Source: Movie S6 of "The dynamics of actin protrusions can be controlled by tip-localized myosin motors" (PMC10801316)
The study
The authors ask how the motor properties of class III myosin MYO3A affect actin-based protrusions, using a deafness-associated mutation and chimeras in which the MYO3A motor and neck are replaced by those of other myosins while the MYO3A tail is kept.

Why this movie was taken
It is the representative movie for the chimera MYO15.3A (MYO15 motor and first two IQ motifs on the MYO3A tail, no kinase domain, GFP at the N-terminus). COS7 cells were transfected and, after 24 h, imaged live by TIRF microscopy at 37 °C, one frame per 10 s. Green is the GFP-tagged chimera; actin and membrane are not labelled. Single panel, a narrow crop between black side bars. The red circles, line and number 1 are a manual MtrackJ track added afterwards, not fluorescence. White scale bar 1 µm. No clock is printed; the file has 60 frames but only about 10 distinct images, so many are repeats.

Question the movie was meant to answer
How does the chimera signal at a filopodium behave over time, and does the tracked position change, in which direction and how fast?

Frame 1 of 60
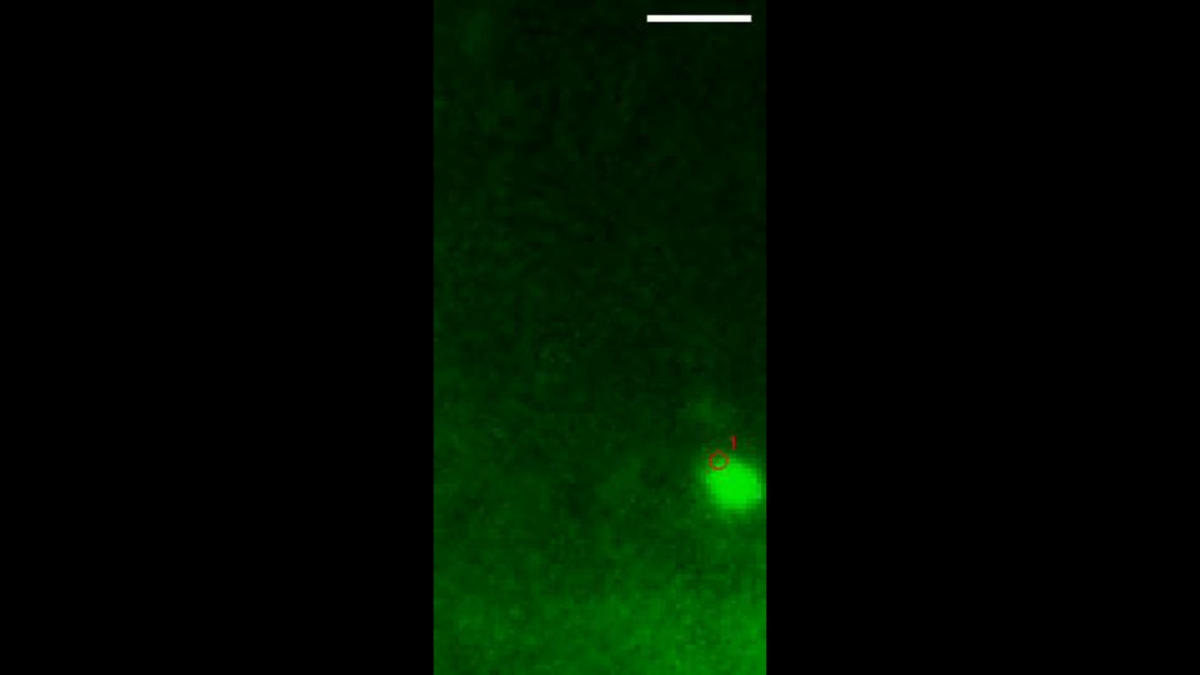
The chimera is concentrated in one compact patch, about half a micrometre across, near the COS7 cell margin, probably at the tip of a short filopodium or at a site where one is starting. A filopodium is a membrane finger around parallel actin filaments whose barbed ends face the tip. It lengthens when actin assembly at those ends outpaces the rearward flow of the bundle. Barbed-end-directed myosins walk tipward along this track, so a tip-enriched pool reflects motor-driven delivery balanced against rearward flow and detachment.

Here a MYO15 motor and two IQ motifs drive the MYO3A tail, whose second actin-binding site is needed for MYO3A to reach tips (PMC7947357). The kinase domain and the MYO3A motor it phosphorylates are both absent, so that brake should be gone. In vitro a MYO15 motor with two IQ motifs moves actin at about 470 nm/s (PMC11754657), against about 55 nm/s for kinase-free MYO3A (PMC5992146). The experiment asks whether this faster motor supports tip accumulation and protrusion growth, and how fast.

Weaker, diffuse chimera signal grades up toward what is probably the cell body, consistent with a cytoplasmic pool. A faint spot lies just beyond the patch. The patch touches the edge of the field and neither actin nor membrane is labelled, so a shaft could run out of view, and one time point cannot reveal extension, retraction or motor movement. The track starts at the patch's outer edge.

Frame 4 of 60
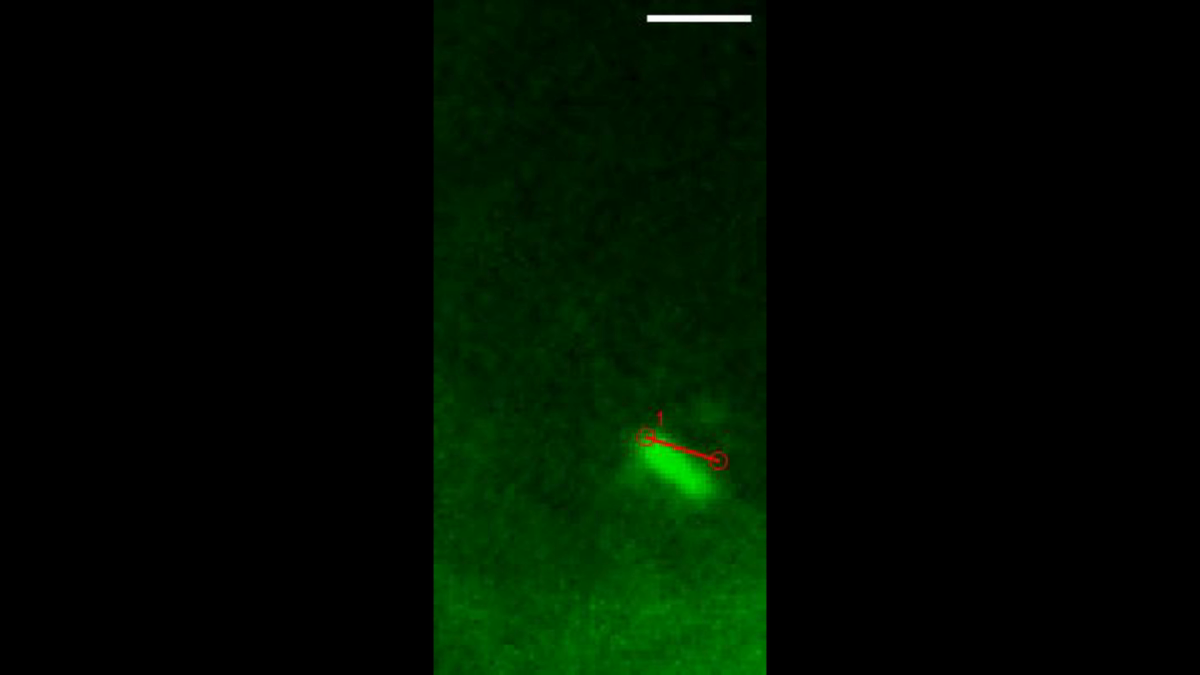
The chimera pool has shifted and been redistributed as a unit, as expected if it rides a moving filopodial tip. Its leading edge advanced about 0.7 µm and its centre about 0.55 µm, mostly along the cell margin and only slightly away from the probable cell body. The single track segment suggests one 10 s step, so roughly 55–75 nm/s, a plausible rate for a growing filopodium but not a measure of motor stepping speed.

The round patch is now a bar nearly 1 µm long, with its trailing end close to the old position. Chimera may be spread along the distal actin bundle behind an advancing tip, where barbed-end assembly would push the membrane while the motors keep up. Alternatively, the filopodium may have swung sideways or tilted flatter into the TIRF field, exposing more of its length. With no actin or membrane label, one step cannot separate growth from sweeping; continued advance along the bar's axis would favour growth.

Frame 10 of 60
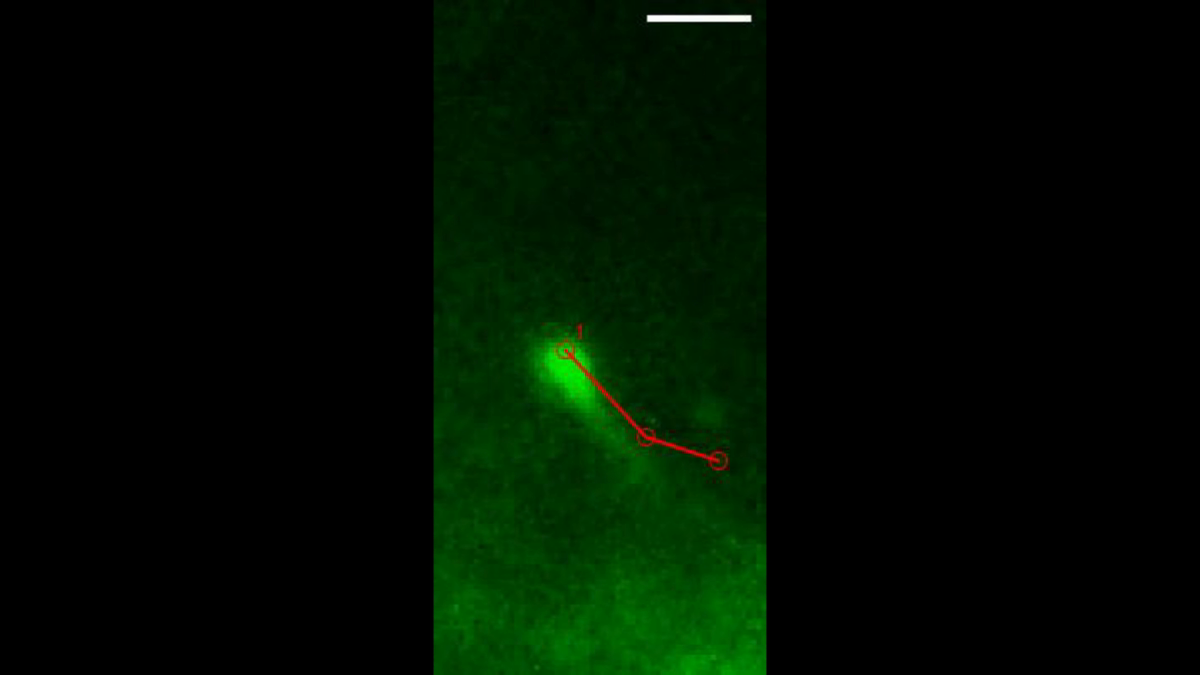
The filopodium is probably extending, carrying its chimera pool outward. The front advanced about 1.1 µm, now clearly away from the probable cell body. If this second track segment is again one 10 s step, that is about 110 nm/s, faster than the first step. At 2.7 nm per subunit, it would need a net gain of roughly 40 actin subunits per second at each growing barbed end, plus any lost to rearward flow.

The chimera's brightest region shortened toward the front, and its centre moved slightly farther than its leading edge. A faint tail reaches about 1.7 µm behind the front, past the former leading end and almost to the cell margin. This links the bright pool to the cell by a plausible shaft, fits a tip-concentrated pool with a sparser population behind it, and favours growth over simple sweeping. The axis also turned outward by about 15–20°, so some pivoting probably contributes. A pool moving along a pre-existing bundle remains possible because actin and membrane are unlabelled.

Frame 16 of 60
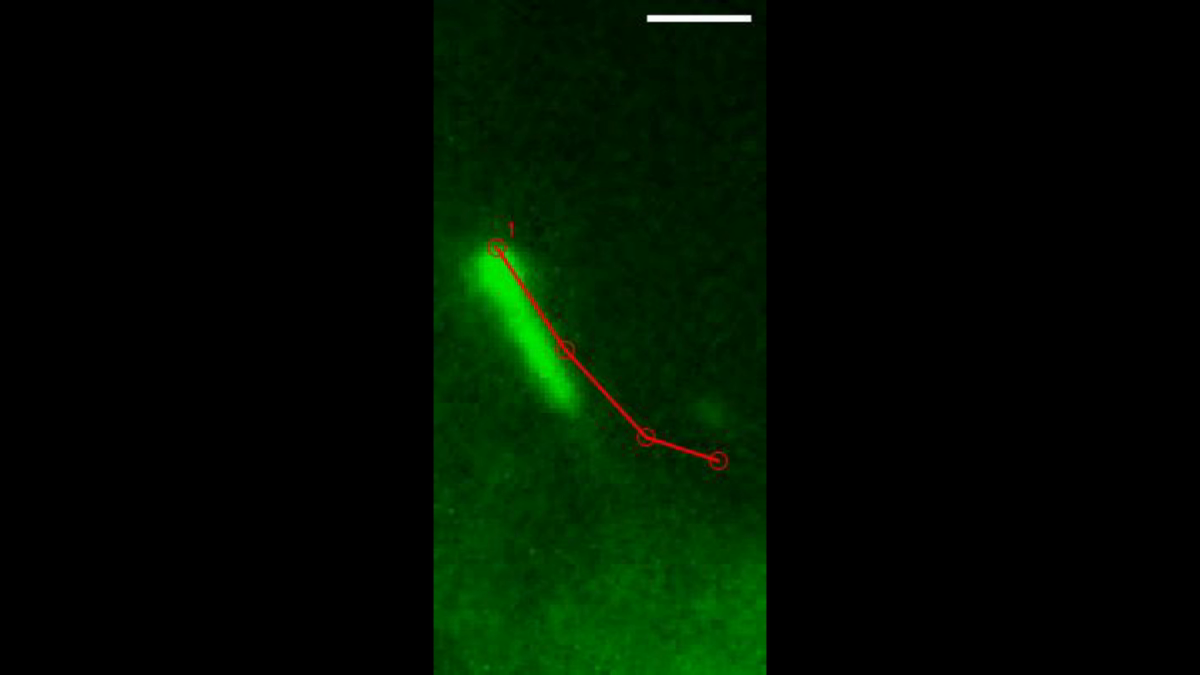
The filopodium has probably kept extending. Its chimera-marked front advanced about 1.2 µm along its path, about 1.0 µm of it directly away from the probable cell body and the rest sideways. If this is again one 10 s step, the path rate is about 118 nm/s, close to the previous step, so barbed-end assembly would be outpacing rearward flow by a steady margin.

The chimera now fills a bright, straight rod about 1.8 µm long, slightly broader at its front, while its rear end remains near the rear of the former patch. The motor may be loading the newly built bundle along its length, with MYO3A-tail actin binding helping to retain it. Alternatively, the shaft may have settled flatter into the TIRF field: the signal brightened abruptly, and the rod ends sharply, with only a much fainter trail continuing toward the cell. The switch from patch back to rod therefore weakens the earlier reading of a strongly tip-restricted pool. The rod also lies about 0.2 µm to one side of the old tip, so the protrusion is pivoting as well as advancing.

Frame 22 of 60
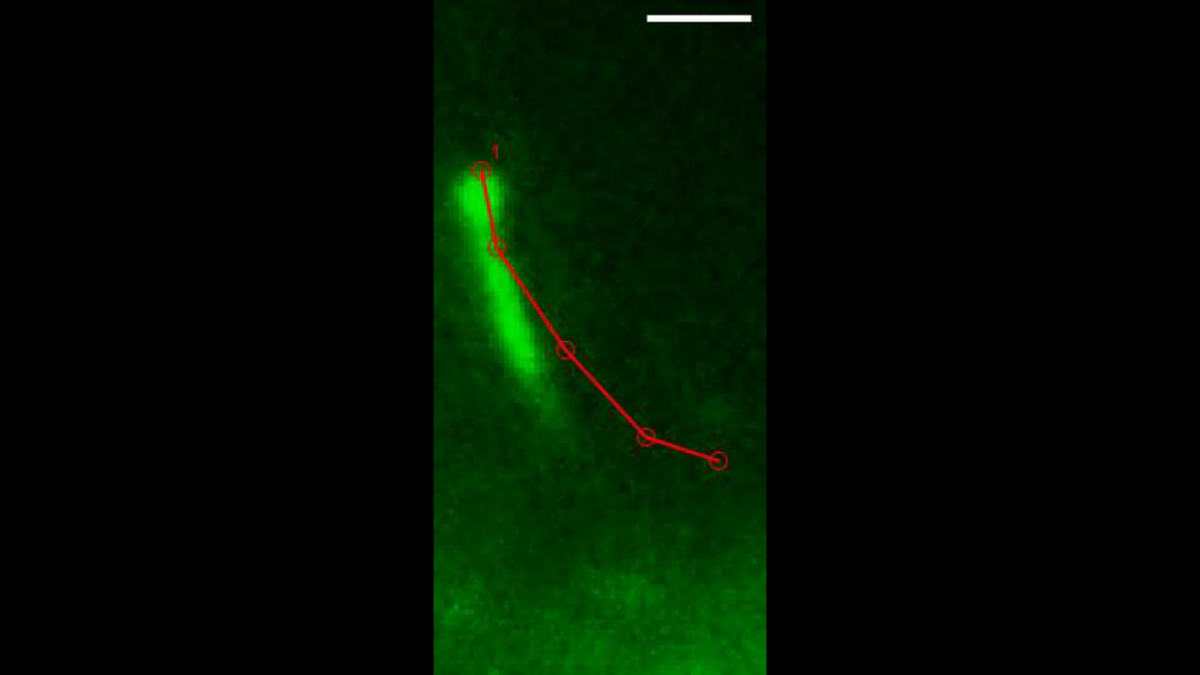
The filopodium is probably still lengthening, but more slowly. Its chimera-marked front advanced about 0.75 µm farther from the probable cell body, or roughly 75 nm/s if this is one 10 s step, against about 118 nm/s before. Net assembly would fall to about 28 subunits per second per barbed end, through slower polymerization, faster rearward flow or both. One slower step is not yet a trend; the path so far averages about 94 nm/s.

The bright chimera stretch is now about 2 µm long, with a faint tail reaching its former rear end. A broad front, a slightly dimmer neck and a bright shaft segment suggest a tip pool partly separating from motors along the bundle, although the overlay partly covers the neck. Those shaft motors could be walking tipward or being carried by the moving bundle. The whole shaft also swung sideways and turned by about 10–15°, now gently curved, which argues against a pool sliding along a stationary bundle.

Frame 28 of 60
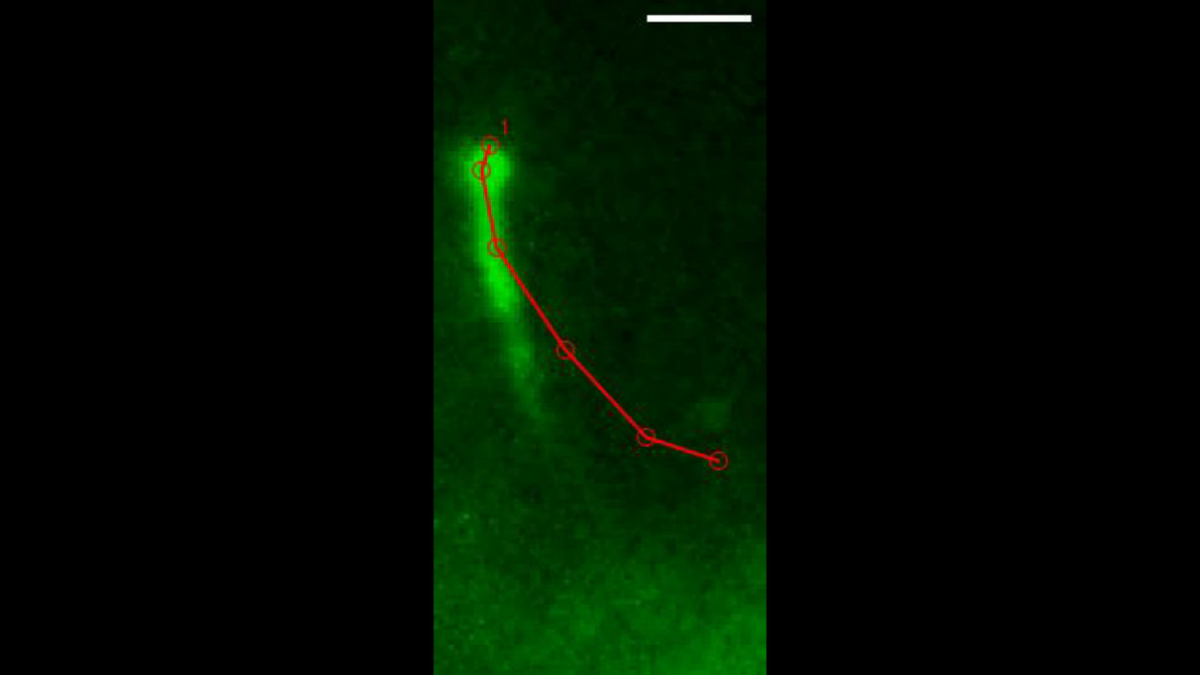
The filopodium is still lengthening, but it is now close to stalling. The chimera-marked tip advanced only about 0.26 µm, roughly 26 nm/s if this is one 10 s step, against about 75 and 118 nm/s in the previous two. Two successive drops make the slowing a trend. Net gain would now be about 10 subunits per second per barbed end, with assembly only just outpacing rearward flow; the average along the path is about 81 nm/s.

The chimera pool has resolved into a broad tip cap and a dimmer, narrower shaft. The rear of the bright shaft segment lies about 0.6 µm closer to the tip, more than the tip itself advanced, leaving a faint tail behind. Motors may be catching up by walking tipward, which would revive the tip-enrichment reading. Detachment from the rear, or the shaft base lifting out of the TIRF field, would look similar.

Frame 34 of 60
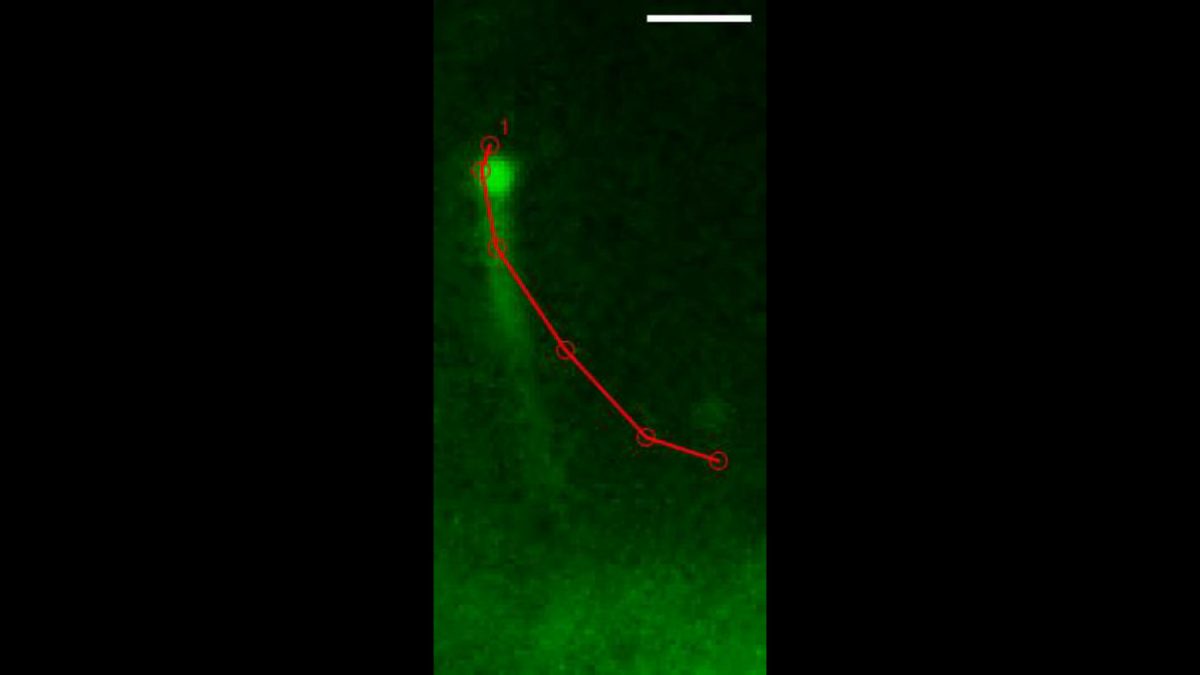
The filopodium has stopped extending, while its chimera pool has become largely restricted to the tip. The tip front sits at or about 0.1 µm behind its previous position and the tip pool's centre moved only 0.1–0.15 µm, mostly sideways. Barbed-end assembly would now roughly match rearward flow. No track point was added, so the tracked extension probably ends here, leaving the path average near 81 nm/s.

The broad cap has condensed into a compact spot, and the shaft has dimmed sharply but can be followed farther back toward the probable cell body, about 3 µm from the tip. Some shaft motors may have caught up with the tip once it stopped moving away. Yet the tip itself lost at least a third of its signal and the protrusion as a whole more than half, so transfer to the tip cannot account for most of the loss. Detachment, or the whole protrusion lifting partly out of the TIRF field, fits better. Uniform bleaching fits poorly, because the cell-body signal is unchanged.

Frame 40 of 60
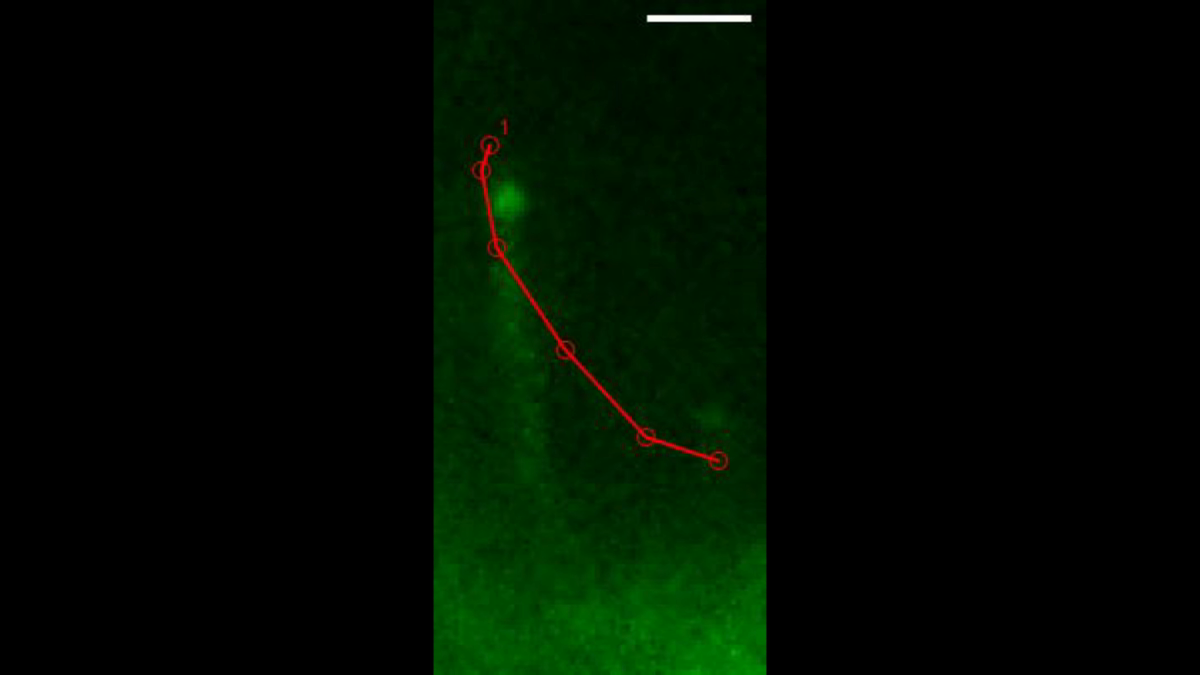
The filopodium has probably switched from stalling to slow retraction while its tip loses chimera. The compact tip pool moved about 0.25 µm back, mostly toward the probable cell body and slightly sideways. If this is one 10 s step, that is about 25 nm/s, far slower than the fastest extension. Rearward flow would now exceed barbed-end assembly, a modest imbalance that could arise simply from polymerization slowing while flow continues. A single short step could also reflect bending or tilting.

The chimera stays in one spot, so the remaining motors still hold the tip as it moves back. Yet that spot is clearly dimmer, and the shaft has faded to a faint trail still traceable toward the cell body. This weakens the earlier idea that shaft motors simply transferred to the tip. Detachment outpacing delivery fits, as does the whole protrusion lifting away from the TIRF field; the persistent cell-body signal argues against general bleaching. Falling motor number may contribute to the lost growth, but could equally follow from it.

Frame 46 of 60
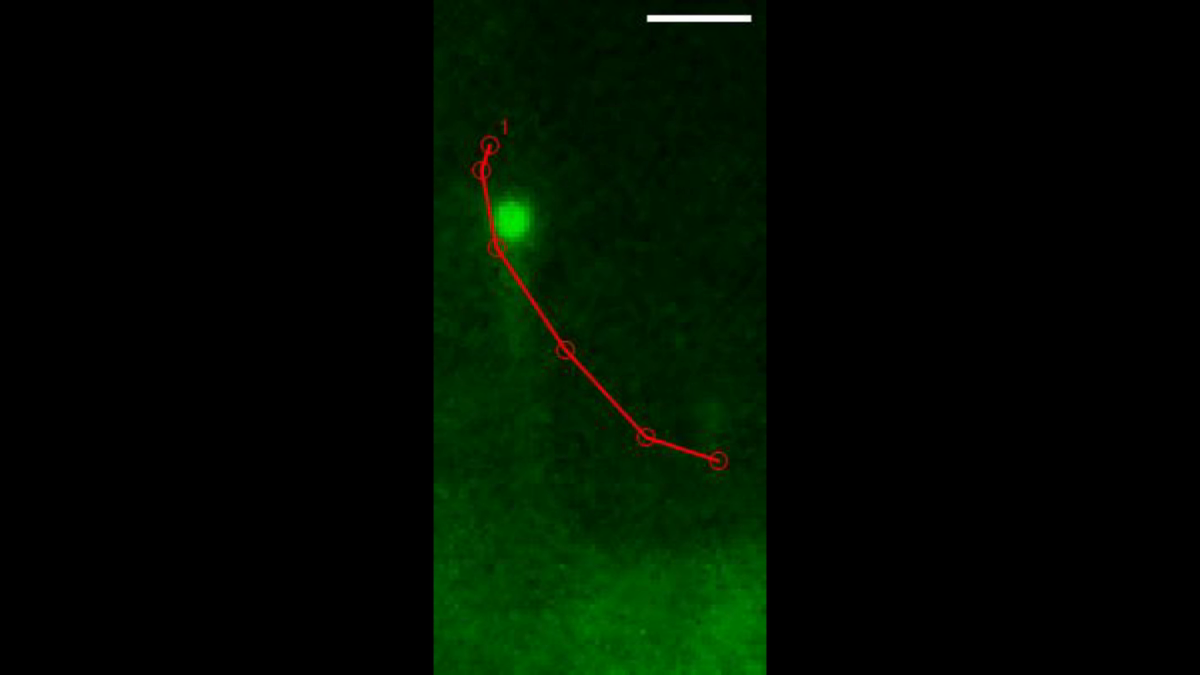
The filopodium is probably continuing its slow retraction, with the chimera still held at its tip. The compact tip pool moved another 0.2 µm toward the probable cell body, along the shaft's axis, or about 20 nm/s if this is one 10 s step. Two similar inward steps make retraction likelier than a single bend, with rearward flow modestly exceeding barbed-end assembly.

The tip pool is now more than twice as bright, while the cell-body signal has barely changed, so a general illumination change is unlikely. The earlier dimming therefore need not have been lasting motor loss: the tip probably lifted and then settled back into the TIRF field. The faint shaft can now be followed only about 1.4 µm behind the tip, against nearly 3 µm before, so the whole protrusion did not simply settle together; it may have tilted, tip down and base up. Fresh delivery along the shaft is also possible, though so faint a shaft offers few visible motors to supply it. If this brightening does reflect more motors, their accumulation alone is not enough to restart growth, which weakens the idea that falling motor number caused the stall.

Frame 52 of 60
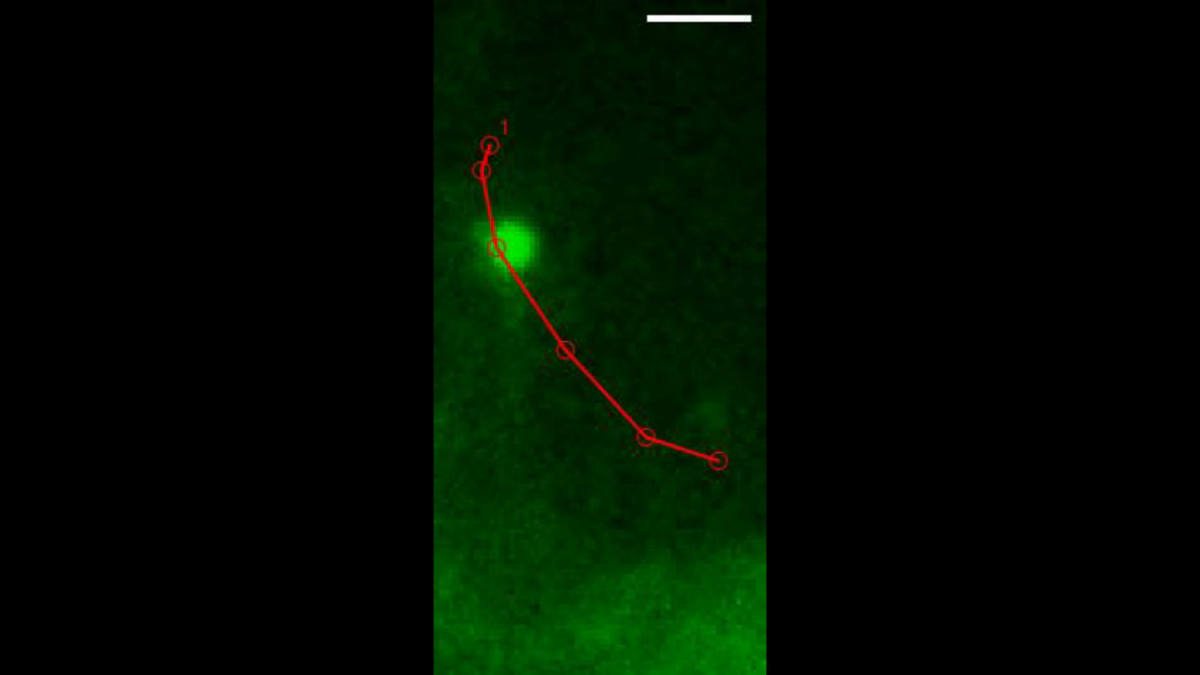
The filopodium is still retracting slowly, and its tip keeps most of the visible chimera. The tip pool moved another 0.25 µm almost straight toward the probable cell body, or about 25 nm/s if this is one 10 s step. Three similar inward steps now total roughly 0.7 µm while the cell margin stays in place, making sustained shortening much likelier than bending. The steady pace fits rearward flow continuing while barbed-end assembly has slowed or stopped.

The tip pool brightened again, by roughly a third, while the protrusion shortened and the shaft faded to within about 1 µm of the tip. If this is real motor accumulation rather than the tip settling closer to the glass, abundant tip motor is not sufficient for growth here. It would also differ from MYO10, whose tip accumulation ceases once retraction begins (PMC11527427). Tip retention during retraction suggests that walking or tight tip binding keeps the chimera from being carried down the shaft.

The pool is slightly broader, with a dim shoulder on one side and a short tail toward the cell. A few motors may be slipping rearward or detaching, or the tip may be swelling or buckling; without membrane or actin labels, these cannot be separated.

